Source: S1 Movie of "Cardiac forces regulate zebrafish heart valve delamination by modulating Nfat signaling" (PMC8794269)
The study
The authors image living zebrafish embryos to ask how the superior atrioventricular valve, between atrium and ventricle, takes shape from endocardial cells (the heart's inner lining), and whether mechanical forces from heartbeat and blood flow matter.

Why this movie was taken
It is part of the basic description of early valve formation in normally developing embryos. Green is membrane-targeted EGFP driven by fli1a (fli1a:gal4ff;UAS:EGFP-CAAX), labelling endocardial cells. One cell is segmented by the authors in blue. The beating heart was imaged about hourly from 53 hours postfertilization (hpf) and reconstructed in 3D; each time point is shown at the same cardiac phase, just before atrial contraction, so heartbeat is not shown. Age is printed at top left (53 hpf in the first frame, 55 hpf in the last). There are far more frames than hourly time points, so many changes may be changes of view or display. White lines are the rendering frame. Scale bar 50 µm. The paper's still images place ventricle left and atrium right; whether this holds here is unsure.

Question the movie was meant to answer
What do the shape and position of one endocardial cell in the valve-forming region do over these hours, relative to its surroundings?

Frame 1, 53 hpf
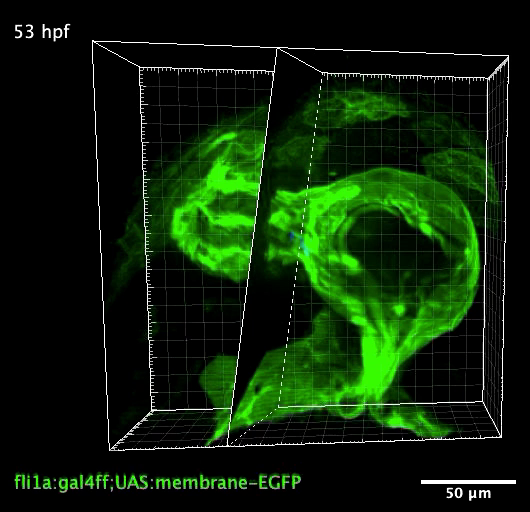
At 53 hpf the endocardium, the endothelial sheet lining the heart, is a continuous tube of two chambers joined by a narrow atrioventricular canal. Membrane EGFP outlines this sheet and, because fli1a is also active in vascular endothelium, probably the vessels around it; the myocardium and the cardiac jelly between it and the endocardium are unlabelled.

The rounded chamber with the wide, open lumen is probably the atrium: it looks distended, as expected just before atrial contraction, and it tapers into a bright stalk continuous with what are probably inflow veins. The smaller, folded lining on the other side is then the ventricle, though part of the gap between the two comes from the cutaway rendering.

With each beat, blood passes through the canal and some can flow back until valves form. From other work, canal endocardial cells sense this flow through klf2a; near the ventricle some extend protrusions into the jelly from about 48 hpf and reach further in by 56 hpf (PMC4894956). How far the forces themselves move and deform these cells is the study's wider question; this movie follows one cell in a normal embryo.

That segmented cell sits at the canal, at the neck where the atrial wall narrows. Only slivers of it show among bright neighbours, so its full shape cannot yet be judged. No free leaflet is discernible, which fits an early stage of valve formation.

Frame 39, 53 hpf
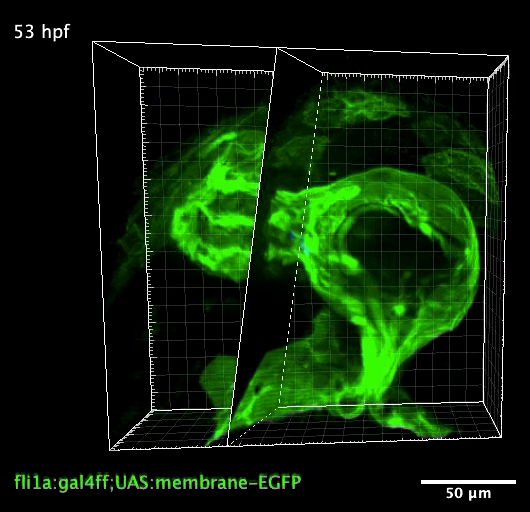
The endocardium has not changed: this is still the single 53 hpf reconstruction, held at one cardiac phase, and only the viewing angle rocks and returns. No cell movement or growth can be read from it.

The tilt does help place the segmented cell. Its two visible parts, one against the atrial wall and a smaller one reaching into the canal toward the ventricle, keep their positions relative to neighbouring membranes. The cell therefore probably lies along the corner where the atrial lining turns into the canal, with its middle hidden by brighter neighbours, though the fragments alone cannot show whether it is flat or already folded.

That gives a starting position for the later hours. From other work, canal endocardial cells change shape and rearrange over hours as valves form, so any real displacement should appear only when the next time point is shown.

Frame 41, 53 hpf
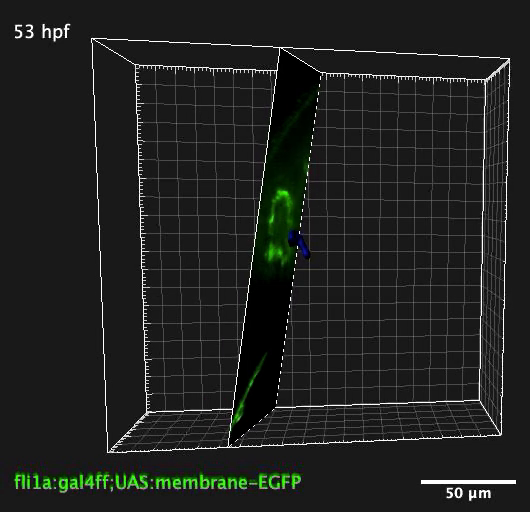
The heart is still at 53 hpf and nothing has moved: the surrounding endocardium is hidden except for one optical section, exposing the whole segmented cell. The two slivers noted earlier belong to one continuous cell, which is bent rather than straight: a short, blunt end meets a longer arm angled toward the atrial side, about 15 µm in all as projected. This supports a cell following the corner between atrial wall and canal, though one view cannot tell a flat cell seen edge-on from a truly elongated one.

In the section, membrane EGFP forms a narrow loop around a dark space, probably the canal lining cut across its lumen. The loop is brighter and more irregular at one end, where cells may be crowded or folded, but no free leaflet is evident. The segmented cell's blunt end overlaps the loop's atrial-facing side, though contact with that wall is uncertain without depth.

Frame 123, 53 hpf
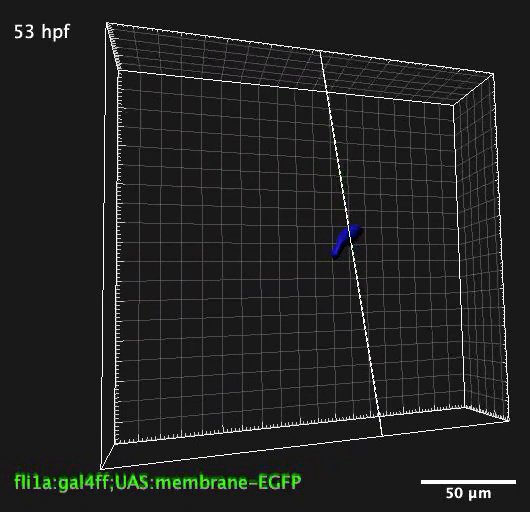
The heart is still at 53 hpf and no biological change has occurred; the same reconstruction has been turned to its opposite side. The turn shows how the cell sits beside the canal. Seen face-on on the way, the section is probably a cross-section of the canal, and its endocardial ring is broad, so its narrow look before was foreshortening.

The segmented cell lies beside the side of the ring where the membrane signal is weakest. In the face-on view its thick end, about 10 µm across, sits outside the brightly labelled outline by roughly 5 µm, with only a faint wall between it and the open lumen. It also crosses the section plane: its thick end projects on the probable ventricular side and its thinner arm on the atrial side. Edge-on, it spans about 22 µm, so it extends partly along the atrium-ventricle axis.

This could be a lining cell in a poorly labelled wall, bent around the corner into the atrium. A cell whose body or arm already lies in the cardiac jelly would look the same, and other work describes such protrusions from ventricular-side canal cells at 48 to 56 hpf (PMC4894956). The jelly is unlabelled, and the opaque section hides the arm face-on. Leaflet formation still cannot be judged.

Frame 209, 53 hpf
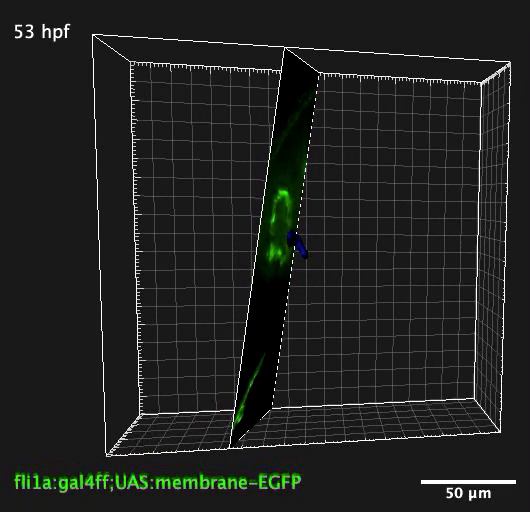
The heart is still at 53 hpf and the cell has not moved or changed shape; this turn shows the same reconstruction from the side its thin arm points toward, probably the atrial side. Here the arm is no longer hidden by the section. It stays narrow, roughly 4-5 µm wide, through a wide range of angles, so a flattened arm is now unlikely. The cell is better described as a bent rod with a thicker end beside the canal wall.

When the canal section is nearly face-on, the whole cell lies outside the bright endocardial ring, again by about 5 µm, and the arm curves along the ring's outer side without entering its lumen. The cell looked outside from the ventricular side too. Parallax alone would not do that from both sides, so a position on the cardiac jelly side is favoured already at this hour, with the arm as a possible protrusion into the jelly.

The ring is faint here, so a poorly labelled lining that still includes the cell is not excluded. A single time point also cannot tell an extending process from a cell that has long been this shape.

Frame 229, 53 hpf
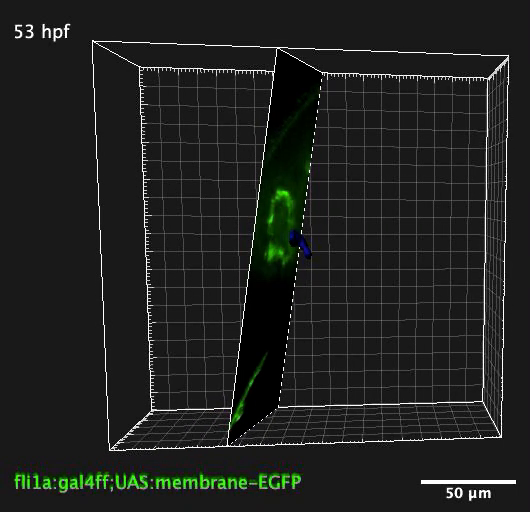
The endocardium is unchanged. This is still the 53 hpf reconstruction, turned by only a few degrees, and the segmented cell keeps its bent shape, with the thick end beside the canal's endocardial ring and the narrow arm angled away. The cell's relation to the ring also holds, so this interval shows no migration, elongation or folding.

The slight turn opens the ring enough to show that its dark interior is bordered by membrane on both long sides, which supports reading it as canal lining around a lumen. The thin, separate line of membrane EGFP far from the ring lies where the section crosses the endothelial sheet near the inflow, so it is probably that sheet cut edge-on. Whether this cell later joins the valve needs the next hourly time point.

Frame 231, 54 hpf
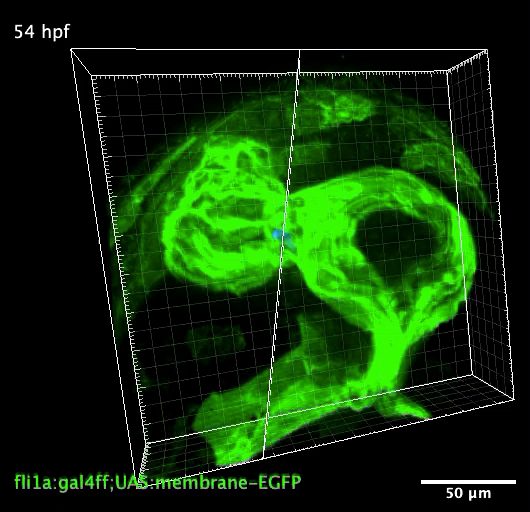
An hour later the heart keeps the same arrangement: a distended, probably atrial chamber meets a smaller, folded ventricular lining through the narrow canal. The ventricle's folds fit a chamber not yet filled by atrial contraction, although growth or trabeculation could also contribute.

The segmented cell is still at the neck. Its blunt end lies on the ventricular side and its arm angles toward the atrial wall, spanning roughly 15 µm in projection, as at 53 hpf. It has therefore kept its place in the canal and its bent form, with no clear migration into a chamber. More of it is visible, but the changed view and overlay could explain that, so a small shift toward the ventricle or a fold cannot be claimed.

The section plane runs through the neck, supporting the ring as canal lining. It also crosses the endothelial sheet near the inflow. No free leaflet is resolved.

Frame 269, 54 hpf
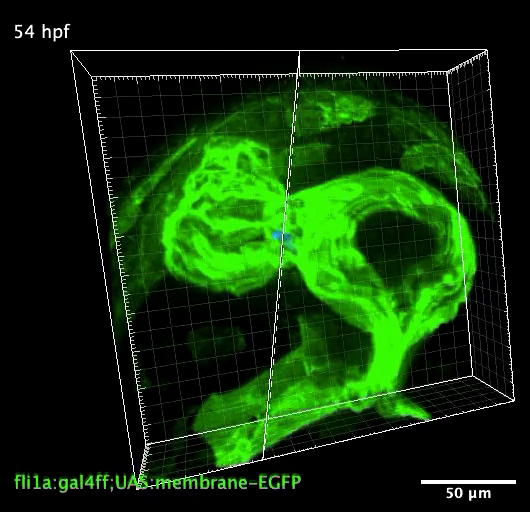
The endocardium did not change here: this is still the single 54 hpf reconstruction, rocked a few degrees and returned. The ventricular folds, the distended atrium and the segmented cell all come back to where they were, so no migration, contraction or folding can be read from it.

The tilt does show how the cell sits in the canal. As the section plane through the neck swings edge-on to oblique, the cell splits into a blunt part on the ventricular side and an arm on the atrial side, and the ventricular part becomes largely hidden at the widest angle. The cell therefore still spans the plane, as at 53 hpf, which strengthens the reading that it lies partly along the atrium-ventricle axis. Because the authors may have repositioned that plane at each hour, it is not a fixed landmark, and a small shift within the canal remains possible. Whether the cell's shape has changed needs the isolated view.

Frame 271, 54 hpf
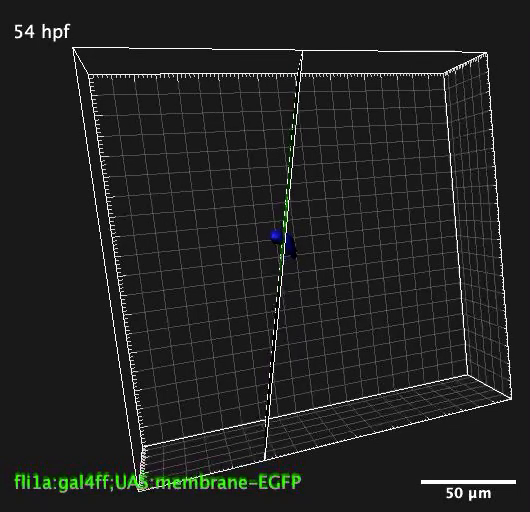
The heart is still at 54 hpf and the cell has not moved; the surrounding endocardium has been hidden, so the segmented cell's outline can now be read. A rounded end, about 7 µm across where visible, projects on the probable ventricular side, and a tapering arm about 14 µm long runs along the atrial side. Together they span some 18 µm in projection, so the 15 µm in my first 54 hpf note was probably low because membrane signal hid part of the cell.

The bent form seen at 53 hpf therefore persists for an hour, as does the division into a ventricular-side end and an atrial-side arm. The rounded end may house the nucleus, which often makes a thin endothelial cell bulge, but no nuclear marker shows this. It looks more distinct than before, yet it is no larger than the thick end at 53 hpf: the section, now edge-on, simply cuts the cell at its bend. No shift of cell volume toward the ventricle is supported. Whether the cell has folded awaits the turned view.

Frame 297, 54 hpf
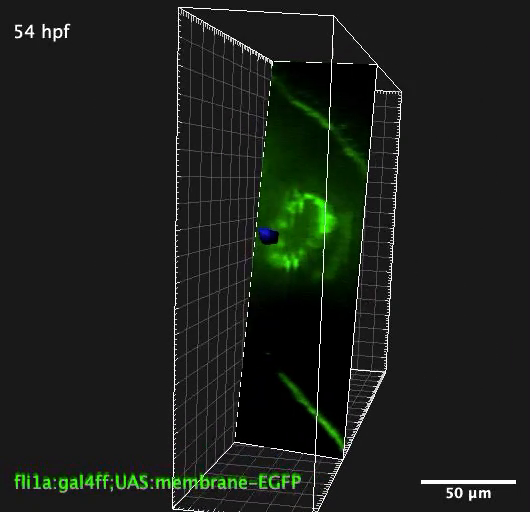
The heart is still at 54 hpf and the cell has not moved; the reconstruction is being turned toward the probable ventricular side. The thick end stays in front of the section while the arm passes behind it, confirming that the cell still spans the plane. Seen more face-on, this end is an angular block about 10 µm across, so "rounded" in my last note described only its edge-on profile. Such compactness fits a cell body that is bulging or folded, but also one that houses the nucleus. The 53 hpf cell was similarly compact, so this is not evidence of change.

The block lies beside a weakly labelled stretch of the endocardial ring, roughly opposite its brightest wall, as an hour earlier. It projects at or just outside the ring's edge. A cell leaving the lining would lie on the cardiac jelly side, but the oblique view shifts anything in front of the plane, so whether it faces jelly or lumen remains unresolved.

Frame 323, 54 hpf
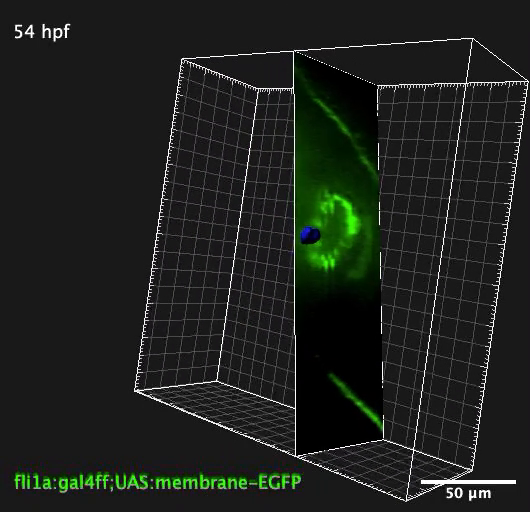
The heart is still at 54 hpf and no cell has moved; the same reconstruction turns through the face-on view of the canal and past it. The segmented cell's thick end stays compact throughout, about 8-10 µm across, and changes only from angular to rounded in outline. With the 7 µm edge-on profile, this indicates a body thick in all directions rather than a flat endothelial sheet. A nucleus, a cell rounding up or an early fold could each produce that thickness, and a membrane label cannot separate them.

At the face-on moment the thick end sits at the outer edge of the endocardial ring, and a labelled wall lies between it and the lumen. That favours a place on the outer, cardiac jelly side, as at 53 hpf. The thick end appears to slide into the ring's weakly labelled side only as the view turns beyond face-on, which is parallax from a body in front of the section and not migration. Whether it still touches the lumen is unresolved. The section still hides nearly all of the arm, so its shape at 54 hpf cannot yet be compared with the narrow arm at 53 hpf.

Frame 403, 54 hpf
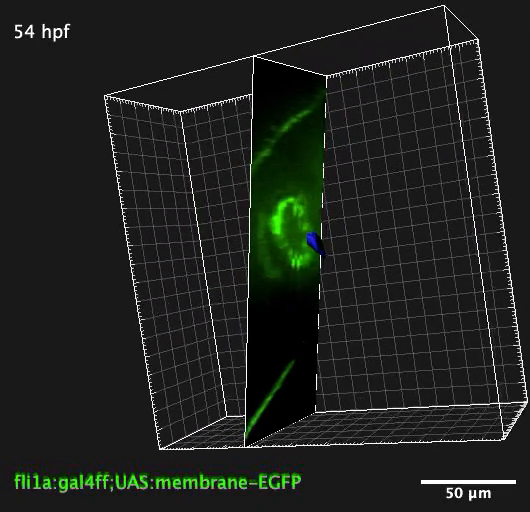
The heart is still at 54 hpf and nothing has moved, but turning the reconstruction to the probable atrial side brings the segmented cell's arm out from behind the section. Seen nearly face-on to the canal, the arm is an irregular plate about 8 by 14 µm; turned toward its edge it is only about 5-6 µm thick. It is therefore flattened, and the "bent rod" description from 53 hpf does not fit this hour.

At 53 hpf the arm was about 4-5 µm wide from this side, so it probably broadened within an hour. That would fit a process that widens as more of the cell enters it, or a sheet-like part spreading along the lining. Differences in angle, section position or segmentation could contribute, so this is a tentative change.

Face-on from this side, the arm again lies at the outer edge of the endocardial ring, opposite its brightest wall, with labelled membrane between it and the lumen. The thick end looked the same from the ventricular side, so a cardiac jelly-side position is supported from both faces. Detachment from the lining is not shown.

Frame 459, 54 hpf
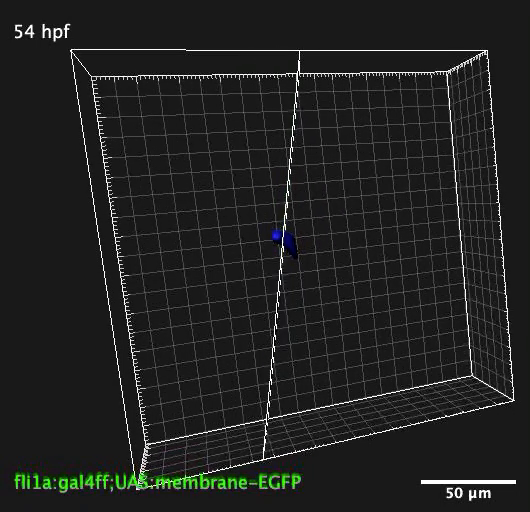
The heart is still at 54 hpf and the cell has not moved; the reconstruction returns to the edge-on view of the canal section and rocks slightly. With the section reduced to a line, almost the whole cell shows as one hooked body. A knob about 7 µm across lies on the probable ventricular side and joins the upper end of an arm about 15 µm long on the atrial side.

The arm runs at only about 20-25° to the section plane, more steeply across the canal axis than the arm at 53 hpf, which stood at roughly 40°. If the plane cuts squarely across the canal at both hours, the cell now spans about 14-15 µm along that axis, against 17-18 µm at 53 hpf, and its full length has dropped from about 22 to about 19-20 µm. A slight shortening is therefore possible, although plane placement and segmentation limit the comparison.

The hook fits a cell whose body sits toward the ventricle while its arm bends round the outside of the canal wall toward the atrium. The bend could be set by that corner or by active reshaping, and only the 55 hpf shape could help separate the two.

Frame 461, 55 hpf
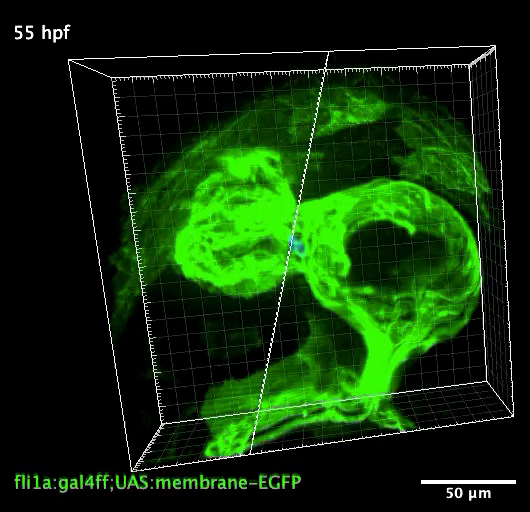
By 55 hpf the segmented cell is still in the atrioventricular neck, between the compact, folded ventricular lining and the distended, probably atrial chamber. Over two hours it has therefore not moved out into either chamber, as expected of a cell that remains part of the valve-forming region.

Its visible part is a slanted patch about 13-15 µm long, running from the ventricular side of the neck toward the atrial wall, as before. Nearly all of it now lies on the atrial side of the section plane, and the ventricular knob seen at 54 hpf is not distinct. The knob could have been drawn in as the cell folded or shifted, but bright neighbouring membranes may simply hide it. The plane also crosses the heart at a different slant, so its position relative to the cell cannot measure movement.

The canal still shows no separable leaflet. Whether the cell has compacted or folded needs the isolated view.

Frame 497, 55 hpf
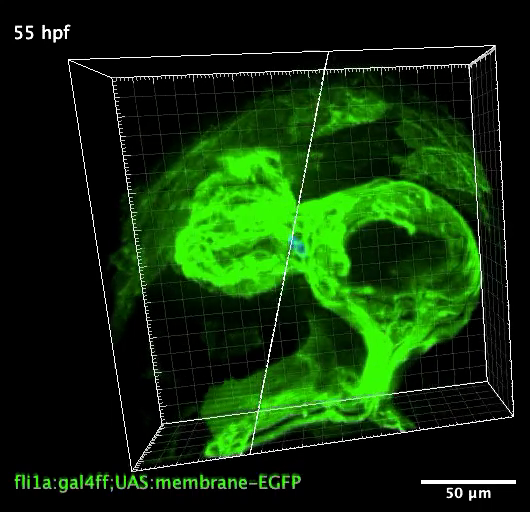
The endocardium did not change over this interval: this is still the single 55 hpf reconstruction, tilted a few degrees and returned. The folded ventricular lining, the distended atrium and the segmented cell all come back to where they were, so no migration or folding can be read from it.

The tilt supports placing most of the cell on the atrial side of the neck. As the section plane opens, the visible patch stays a single slanted body beside the atrial lining, with only its upper tip meeting the plane, and no separate knob appears on the ventricular side. At 54 hpf a similar tilt split the cell into two parts.

That would fit a cell drawing in its ventricular end or folding, but the section itself can cover that end, and the plane was probably placed differently at this hour. Whether the knob is gone or just hidden remains open until the surrounding endocardium is removed.

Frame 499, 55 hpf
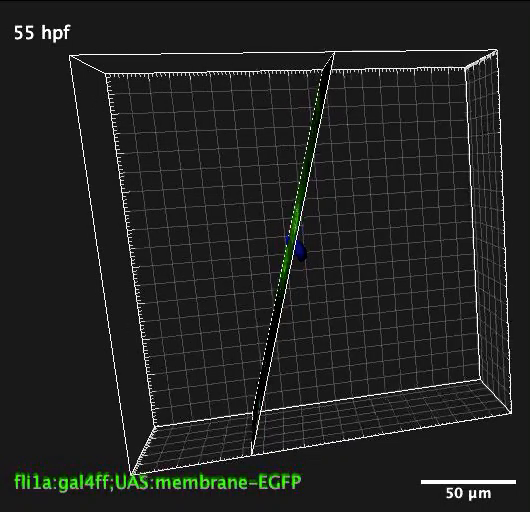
The heart is still at 55 hpf, with the surrounding endocardium hidden, and the segmented cell proves to have kept a ventricular end. A sliver about 2-3 µm wide lies on the ventricular side of the section, so my last two notes went too far in suggesting that this end might be gone. The cell therefore still bridges the plane, with about 17 µm between its visible extremes, slightly less than at 54 hpf.

Its visible volume is distributed differently, however. The ventricular knob was prominent an hour ago and stood about 7 µm clear of the section; now the most prominent part is a smooth, rounded lobe, about 6 by 11 µm, on the atrial side. The cell could have shifted its body toward where its arm lay, as expected if the body follows a process, or it could have folded. A differently placed plane would divide an unchanged cell in the same way, though the plane crosses the neck at nearly the same place as an hour earlier, and the section covers the cell's middle. The turned views should test this.

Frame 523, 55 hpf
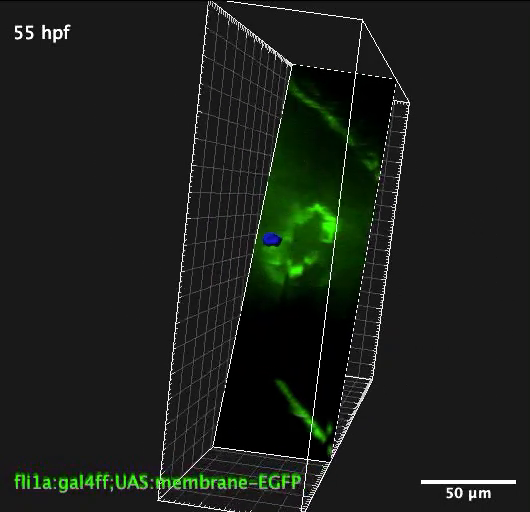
The heart is still at 55 hpf and no cell has moved; turning toward the probable ventricular side shows that the segmented cell's ventricular end is larger than the sliver suggested. It widens steadily with the turn into a compact oval about 9 by 6 µm, while edge-on it stood only 2-3 µm clear of the section. This end is therefore not a thin tail but a broad part of the cell that barely emerges from the plane. At 54 hpf it was similarly broad but stood out further, so either cell volume has shifted toward the atrial side or the section lies closer to this end.

In this nearly face-on view the oval stays beside the weaker wall of the endocardial ring, opposite the brightest wall, and a labelled wall separates it from the dark lumen. Because it projects so little, parallax should be smaller than at 54 hpf, which favours a position on the outer, cardiac jelly side, as in the earlier face-on views. Whether it keeps a connection to the lining or the lumen elsewhere cannot be seen here.

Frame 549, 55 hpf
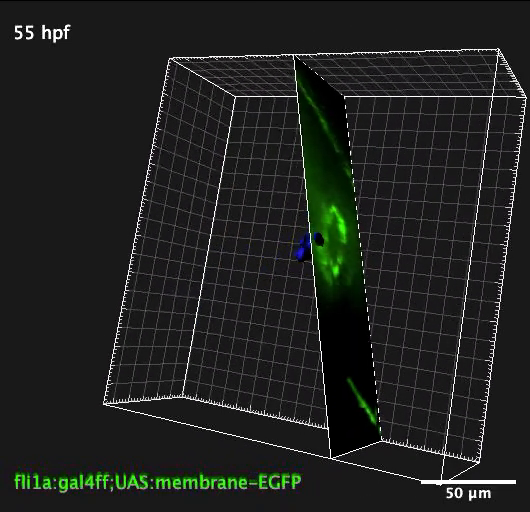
The heart is still at 55 hpf and no cell has moved. As the reconstruction turns past the face-on view of the canal, the segmented cell's atrial part emerges from behind the section while its ventricular end stays in front, so the cell still bridges the plane. The atrial part is uneven, about 15 µm long, with a smaller upper lobe and a larger lower one separated by a narrow groove. The groove could mark a cell bending on itself, a shallow dent in one compact body, or rough segmentation; this angle cannot separate them.

The ventricular end barely shifts across the section during the turn, confirming that it projects little. It remains just outside the brighter endocardial ring, beside its weaker wall, which strengthens slightly the case for an outer, jelly-side position. Whether the cell has detached from the lining cannot be told, because the section hides the junction between its two parts.

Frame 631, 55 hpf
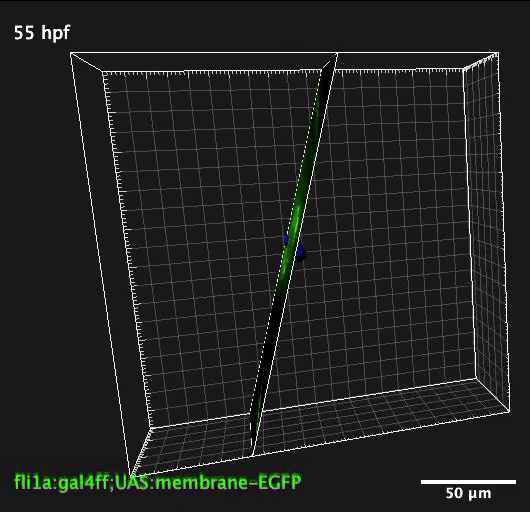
The heart is still at 55 hpf and no cell has moved; the turn to the probable atrial side shows that the segmented cell's atrial part is one broad mass. Seen nearly face-on to the canal, it is a blocky body about 15 by 13 µm; edge-on it is roughly 8 µm thick. The groove seen during the turn does not divide it into two limbs from this side, so a surface dent fits, and folding remains possible but unproven.

At 54 hpf this part was a plate roughly 14 by 8 µm, and its outline from this side has grown from about 80 to 140 µm². With the smaller ventricular projection, this suggests that cell volume moved toward the atrial side, into the region the arm occupied before. A differently placed section or segmentation could contribute.

The cell lies outside the bright endocardial ring, beside its weaker wall, when viewed face-on here, as it did from the ventricular side, so a cardiac jelly-side position is supported from both faces. Its distance from the opposite, brightest wall, about 33-35 µm, matches the earlier hours, so no sideways migration away from the canal is measurable. Detachment from the lining is not shown, and parts still project on both sides of the plane.

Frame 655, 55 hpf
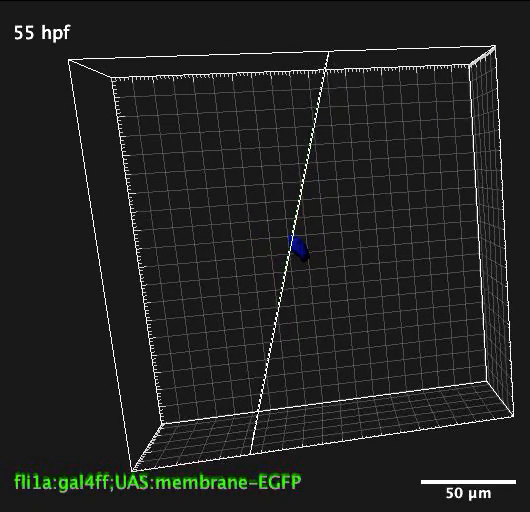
The heart is still at 55 hpf and no cell has moved, but turning the canal section almost fully edge-on uncovers the middle of the segmented cell. The cell is one stout, club-shaped body about 16 µm long and 8 µm thick in this view; since it was about 13-15 µm broad face-on, it is a thick block rather than a rod. It angles away from the plane at about 45° toward the probable atrial side, with only 1-3 µm projecting on the ventricular side. Its broad ventricular "end" is therefore a shallow cap on the same body, and no second limb shows.

Compared with the same kind of view at 54 hpf, the hooked outline with its knob is gone, and edge-on length has fallen from about 22 µm at 53 hpf, through 19-20 µm, to 16 µm. Moving the section could change how much lies on either side but not straighten a hook or shorten the cell, so the cell probably drew in its ventricular end and thickened on the atrial side, unless segmentation accounts for it.

A body gathering into a region first reached by a narrow arm would fit a cell entering the cardiac jelly behind its own process, as described for valve-forming cells in other work (PMC4894956). The movie shows neither detachment from the lining nor the jelly itself.

